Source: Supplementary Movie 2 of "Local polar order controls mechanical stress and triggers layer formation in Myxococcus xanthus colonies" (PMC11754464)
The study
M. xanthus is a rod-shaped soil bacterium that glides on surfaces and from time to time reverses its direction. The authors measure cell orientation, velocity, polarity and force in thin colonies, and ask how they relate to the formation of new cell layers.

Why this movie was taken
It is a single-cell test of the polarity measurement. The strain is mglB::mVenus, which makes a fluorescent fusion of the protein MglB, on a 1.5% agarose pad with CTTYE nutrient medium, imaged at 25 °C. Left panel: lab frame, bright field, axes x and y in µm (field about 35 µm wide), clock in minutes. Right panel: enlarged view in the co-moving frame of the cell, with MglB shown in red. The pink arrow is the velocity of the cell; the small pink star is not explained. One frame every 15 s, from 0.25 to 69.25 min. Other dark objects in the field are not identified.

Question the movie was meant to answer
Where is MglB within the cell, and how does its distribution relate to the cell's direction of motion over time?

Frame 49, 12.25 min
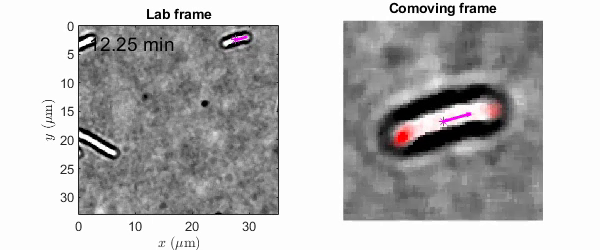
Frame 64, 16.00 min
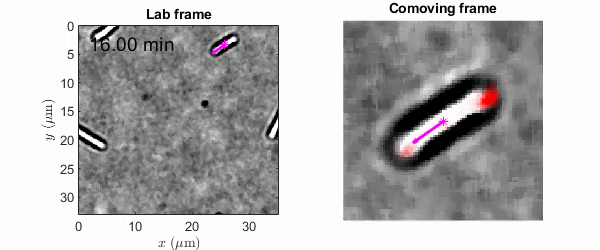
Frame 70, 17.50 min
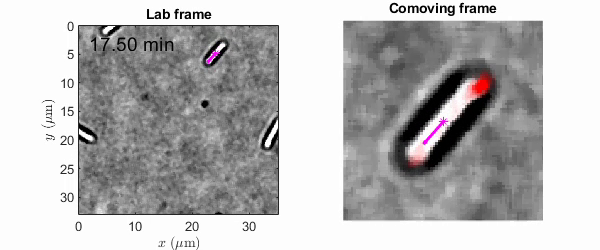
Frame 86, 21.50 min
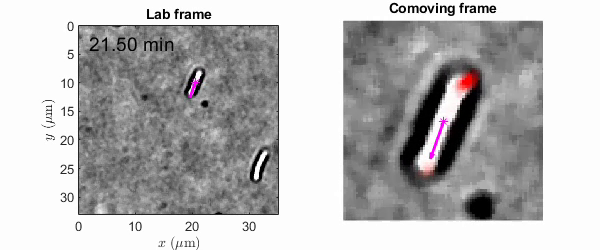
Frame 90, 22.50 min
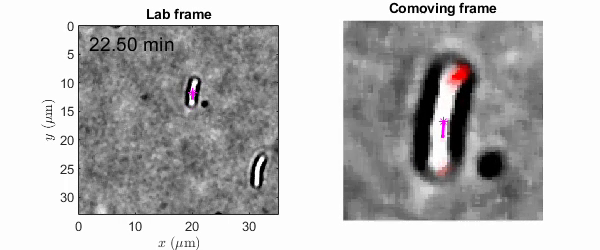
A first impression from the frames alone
Incomplete MglB excursions come shortly before full pole swaps, as if the switch tries and fails before it succeeds. Seen: at 12.00–12.25 min velocity dips, the rear MglB cluster shrinks and the front patch broadens. By the notes the rear recovers at 12.75 min and the swap follows at 13.00 min. Around 49.5–51 min the front fills to parity, the rear regains dominance by 51.25–51.50 min, and the real swap comes about 2 min later. Before the second swap the front patch is fuller at 42.50 min, only one frame ahead of parity. The notes treated the 12.25 min event as flicker, but the two larger excursions both sit close to a reversal, and none that large is noted in the 30-minute run. Inference: the switch may become excitable before it commits, with sub-threshold attempts. Partial MglB exchange may occur while too little MglA has moved. Three reversals in one cell cannot exclude chance.

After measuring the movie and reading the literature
One cell's rear marker briefly balanced without reversing
Once, in one gliding bacterium, the protein that marks its rear appeared equally strong at the front while the cell kept moving, then became lopsided again before the next reversal; this happened before only 1 of 3 reversals, so it does not show that failed attempts come before success.

The decisive tests, raw intensities from many cells with MglA also labelled, cannot be run on this movie. The timing test that could be run does not support the first reader's rule: only 1 of 3 reversals, in one cell, has a clear partial change before it.

Myxococcus cells carry MglB mainly at the rear pole, and it changes poles when the cell reverses. I measured red signal at each pole in all 277 frames; the measure finds all three complete swaps. Of three claimed precursors, one stands. From about 49.25 to 51.0 min the front pole fills until it matches the rear. Asymmetry goes from -0.54 to about zero and back to -0.48 by 52.0 min; the real swap starts at 52.75 min. Near-parity is robust in two frames and depends on threshold in the earlier ones. The event is visible by eye. The change at 12.0-12.5 min is not separable from the scatter of its run, and the rear does not recover as reported. The rise at 42.0-42.75 min is the beginning of the swap.

Several measurements count against a simple reading. During the event the displayed rear signal did not fall, so "exchange" is not shown. Total red rose by over half, as it also does at true swaps; clipping, rescaling or recruitment from an invisible diffuse pool could do this. Some of the frames are soft, and asymmetry tracks sharpness in this run, though equally soft frames elsewhere show nothing similar. The whole run is weakly polarised. The ratio between poles is safer than absolute amounts, but a subtracted threshold could exaggerate it.

Motion is informative but limited. An outline track suggested a pause; the drawn arrow had corrupted it. Registering the background shows the cell gliding at about 1 um/min throughout, while the same method shows stops at the second and third reversals. A pause of a few seconds would be missed. Seen, then, is that apparent MglB symmetry once did not reverse this cell. Why is untested.

One random event would fall that close before a swap about 14% of the time, with a window chosen afterwards. Two long runs contain no such event, which keeps the idea open without supporting it.

The source paper uses this strain to show that MglB marks the rear. Fig. 1e probably shows the same cell, sparsely sampled and without comment. The nearest paper I opened plots MglB at both poles as cells reverse, and another reports bipolar MglB in a quarter of wild-type cells. I found no report of an MglB swap that starts and returns, but could not see that plot or the primary oscillator paper.

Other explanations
These overlap; the figures are not a partition.
1) Display gain or normalisation (Fig. 1e says 'rescaled brightness'). For: total red rises at every parity (326 to 390; 194 to 304; event 3 241 to 381; 273 to 370). Against: a pure gain cannot change the pole ratio, though gain with a subtracted threshold can. About 0.12 that it alone makes event 3; likely that it exaggerates it.
2) Focus or tilt. For: sharpness low at 50.00, 50.25, 50.75 min; r -0.47 with asymmetry in this run. Against: equally soft frames at 4-5, 8.5-9, 19-23, 33-35 and 57 min show no symmetrisation. About 0.13.
3) Fluctuation of a weakly polarised run, unrelated to the next reversal. For: run-wide low polarity, 14% chance timing. Against: none measured. About 0.6 as the account of timing.
4) Slow oscillation in the third run. For: autocorrelation peak at 3.75 min. Against: about 2.5 cycles, chosen after looking. About 0.08.
5) Bleaching: red declines slowly after about 33 min and cannot give a rise and a one-frame return. About 0.01.

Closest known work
Nearest: PMC2907295 (opened, passages). Same: MglB-YFP at the lagging pole switches when cells reverse; its Fig. 3B plots both pole intensities over time with reversals marked. Different: no transient symmetry without reversal in the passages read; the figure image was not available, so its trace could contain one. Left as new: one displayed MglB near-parity that returned to the old side while the cell kept gliding.
PMC3420945 (opened, passages): 25% of wild-type cells show bipolar MglB-YFP, ascribed to pole-to-pole dynamics; snapshots cannot separate failed from completed swaps.
PMC3441718 (opened, passages): MglB predominantly bipolar asymmetric; a pole ratio up to 2 counts as bipolar symmetric. No event timing.
PMC6876712 (opened, passages): summarises the gated relaxation oscillator, in which MglA reaches the lagging pole, colocalises with MglB, the cell pauses and MglB relocates. Differs: no pause here; MglA not seen.
PMC10803039, PMC10329633 (opened, passages): feedback models of the switch; no aborted MglB swap in the passages read. PMC10519157 (opened, passages): analogous PilG polarity in Pseudomonas.
Guzzo et al. 2018, the primary oscillator paper, was not found in the searches and not read.

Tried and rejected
Two early segmentations gave unusable or clipped pole values (checks missed part of the panel) and were replaced by a fixed region around the cell centre. A lab-frame track suggested slowing to 0.3 um/min at 50.75 min; the drawn arrow hides the cell there, and background registration gave 1.05 um/min, so the slowdown was rejected. A 3.75 min oscillation rests on one run. Movie 3 cannot test the claim.

